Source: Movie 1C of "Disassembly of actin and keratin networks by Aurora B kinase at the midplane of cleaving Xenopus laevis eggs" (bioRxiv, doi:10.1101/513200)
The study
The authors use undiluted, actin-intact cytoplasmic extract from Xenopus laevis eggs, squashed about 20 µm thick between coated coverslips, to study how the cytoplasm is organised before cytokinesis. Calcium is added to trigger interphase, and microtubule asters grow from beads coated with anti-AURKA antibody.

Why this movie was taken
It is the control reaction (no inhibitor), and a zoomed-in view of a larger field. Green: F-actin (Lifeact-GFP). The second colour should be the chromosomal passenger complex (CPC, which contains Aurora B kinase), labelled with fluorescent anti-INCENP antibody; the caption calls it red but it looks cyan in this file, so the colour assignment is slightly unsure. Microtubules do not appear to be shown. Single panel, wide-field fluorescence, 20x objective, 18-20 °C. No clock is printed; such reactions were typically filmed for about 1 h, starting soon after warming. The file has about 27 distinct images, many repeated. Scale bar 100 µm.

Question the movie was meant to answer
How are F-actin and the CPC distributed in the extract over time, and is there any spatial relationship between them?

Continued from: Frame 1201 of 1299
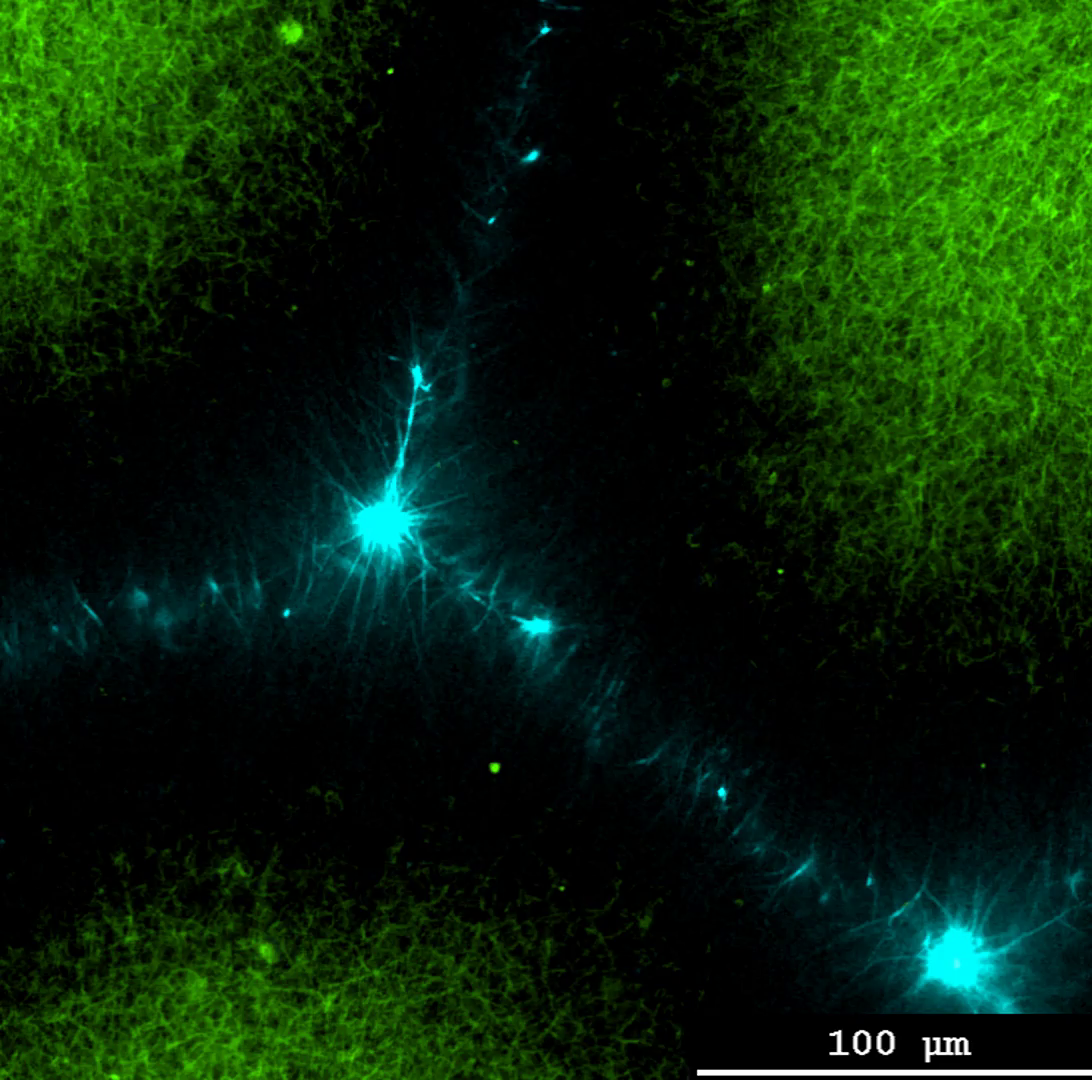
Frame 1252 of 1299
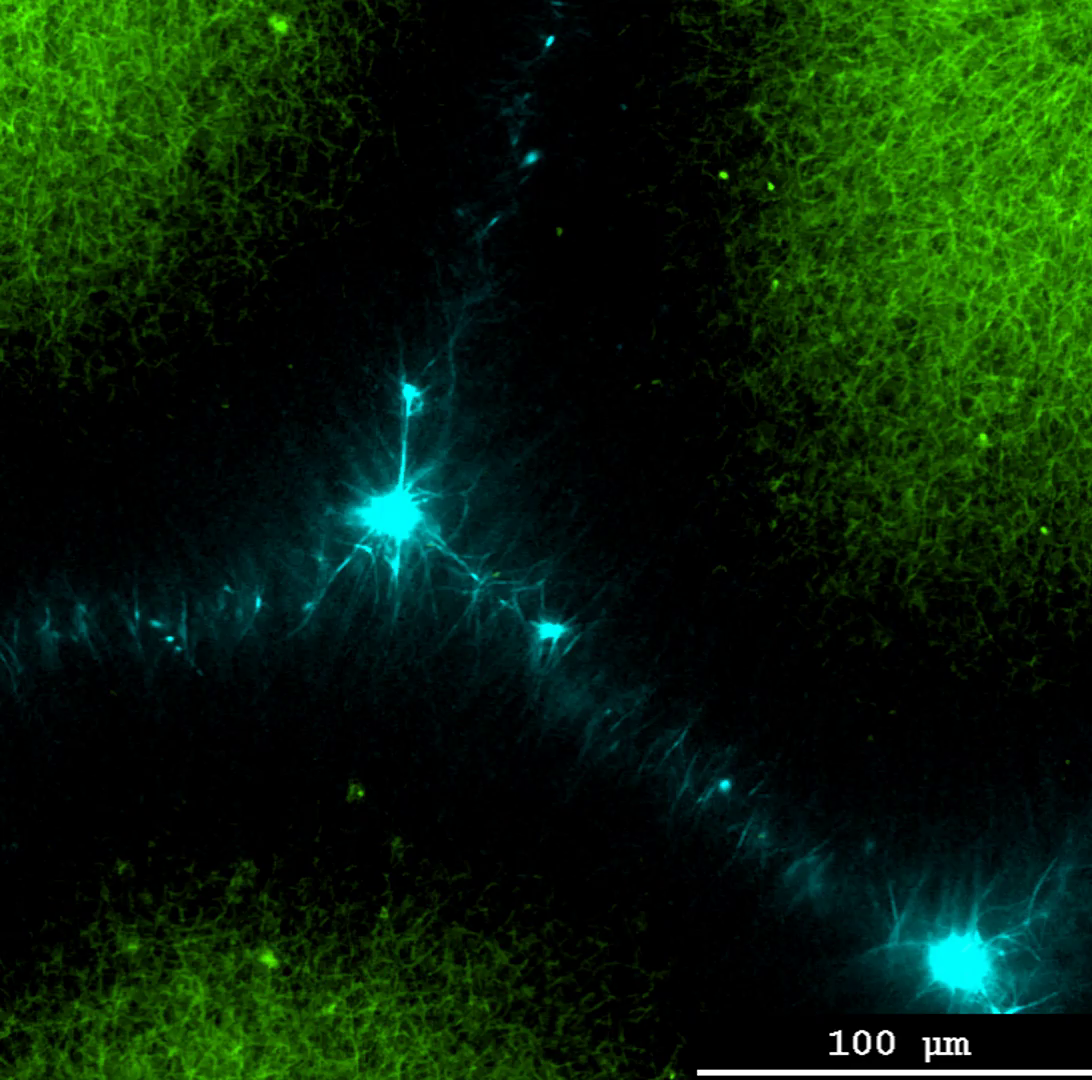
The CPC-coated bundles around the upper star are gathering into fewer, thicker arms. Many of its evenly spread fine rays are replaced by a spoke toward the left boundary, a short downward spike and a kinked, branching strand toward the neighbouring focus. Lateral zippering of microtubules by crosslinkers or motors probably drives this, although bundles moving into focus could contribute. The cable to the upper focus straightens and shortens from about 38 to 31 µm. In contrast, the focus on the other side moves about 4 µm farther away despite apparent strands between them, and the two main stars stay about 180 µm apart, so contraction remains local. Transverse CPC streaks persist along the boundaries, suggesting their turnover continues.

F-actin edges recede only a few micrometres over this shorter interval, and the gap stays open. The right and lower meshes still creep 1–2 µm away from it. The upper-left mesh still creeps about 1 µm toward it, while the bright particle there moves about 4 µm the other way, so that particle slips relative to the network and is a poor tracer of it.

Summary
Xenopus egg cytoplasm partitions itself using microtubule asters. Where neighbouring asters meet, their boundary recruits CPC and loses F-actin. No clock is printed, but the images match one-to-one the wider companion view labelled 8–48 min, so this movie runs from about 8 to 43 min, with about 1.4 min between distinct images.

At frame 1, actin bundles radiate from two beads within a continuous meshwork, before the asters meet. CPC streaks appear midway between them by about frame 100; by 202 they form a band and actin has just begun to thin along it. By frame 400, actin has cleared along the first boundary, the band joining it and the left boundary, while CPC on the upper boundary has newly become prominent. By 601, the boundaries have joined and three actin-rich domains are separated. From 802 to 1252, the gaps widen from roughly 55–80 to 100–145 µm. Through this late phase the actin mesh moves much less than its retreating edges, and in one domain flows toward a gap whose edge stays put, so loss at the margins, probably through Aurora B, contributes more than outward movement. CPC-coated bundles gather into cables and stars, while new transverse streaks repopulate sparse boundaries by 1201; tubulin marks the same stars in the companion view. In an egg, such clearing could mechanically separate the future daughter cytoplasms before furrowing.

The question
The movie clearly shows the spatial relationship. F-actin starts continuous (frame 1) and ends in separate domains (601–1252), while CPC lies along the middle of the actin-poor zones. CPC appears first (100–151), actin falls beside it about 1–3 min later (202) and clears by 400, and the same order recurs at the left and upper boundaries (202–601). Persistent actin inside the domains rules out uniform bleaching as the explanation. The relationship is not a point-by-point exclusion: the gap far exceeds the CPC band and persists beside sparse CPC (802–1000). Causation is not answered by this movie alone, because asters could organise both independently. In the companion reaction with the Aurora B inhibitor barasertib, asters still grow and meet, but neither CPC bands nor actin-cleared boundaries form, which supports a requirement for Aurora B. The CPC identity rests on the caption, its location and the matching red CPC signal in the wider view.

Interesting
1. Actin clearing spreads tens of micrometres beyond CPC and continues when CPC is patchy. A diffusible or long-lived phosphorylation signal, weak undetected CPC, or contraction could explain this. Edges outrunning the mesh argue against contraction alone, and in other extracts blocking myosin-II slows aster separation without affecting midplane actin depletion [PMC13640693]. Comet-like actin rods remain in the gap, so polymerisation is probably not fully blocked. The observation is firm; how the signal spreads is uncertain. An Aurora B activity sensor and acute inhibition after clearing would test it.

2. CPC bundles condense into stars, especially at boundary junctions, and smaller stars form elsewhere. Motors or crosslinkers may cluster microtubules. Condensation is clear, but the mechanism is a guess. Bead-free asters in related extracts point most plus ends inward and need MKLP2 and Aurora B [PMC12516129], a possible precedent. Image tubulin and plus-end comets here, then inhibit kinesin-6 or dynein or deplete PRC1.

3. Radial actin becomes a more isotropic mesh, and by frame 400 the dense bead cap has turned into an actin-poor halo. The caps also vanish in the barasertib reaction, so this change probably does not need the CPC; actin may lose its coupling to microtubules. I am fairly confident of the change, though beads leaving view complicate comparison. Track actin flow and microtubules together in a wider field, with and without myosin inhibition.

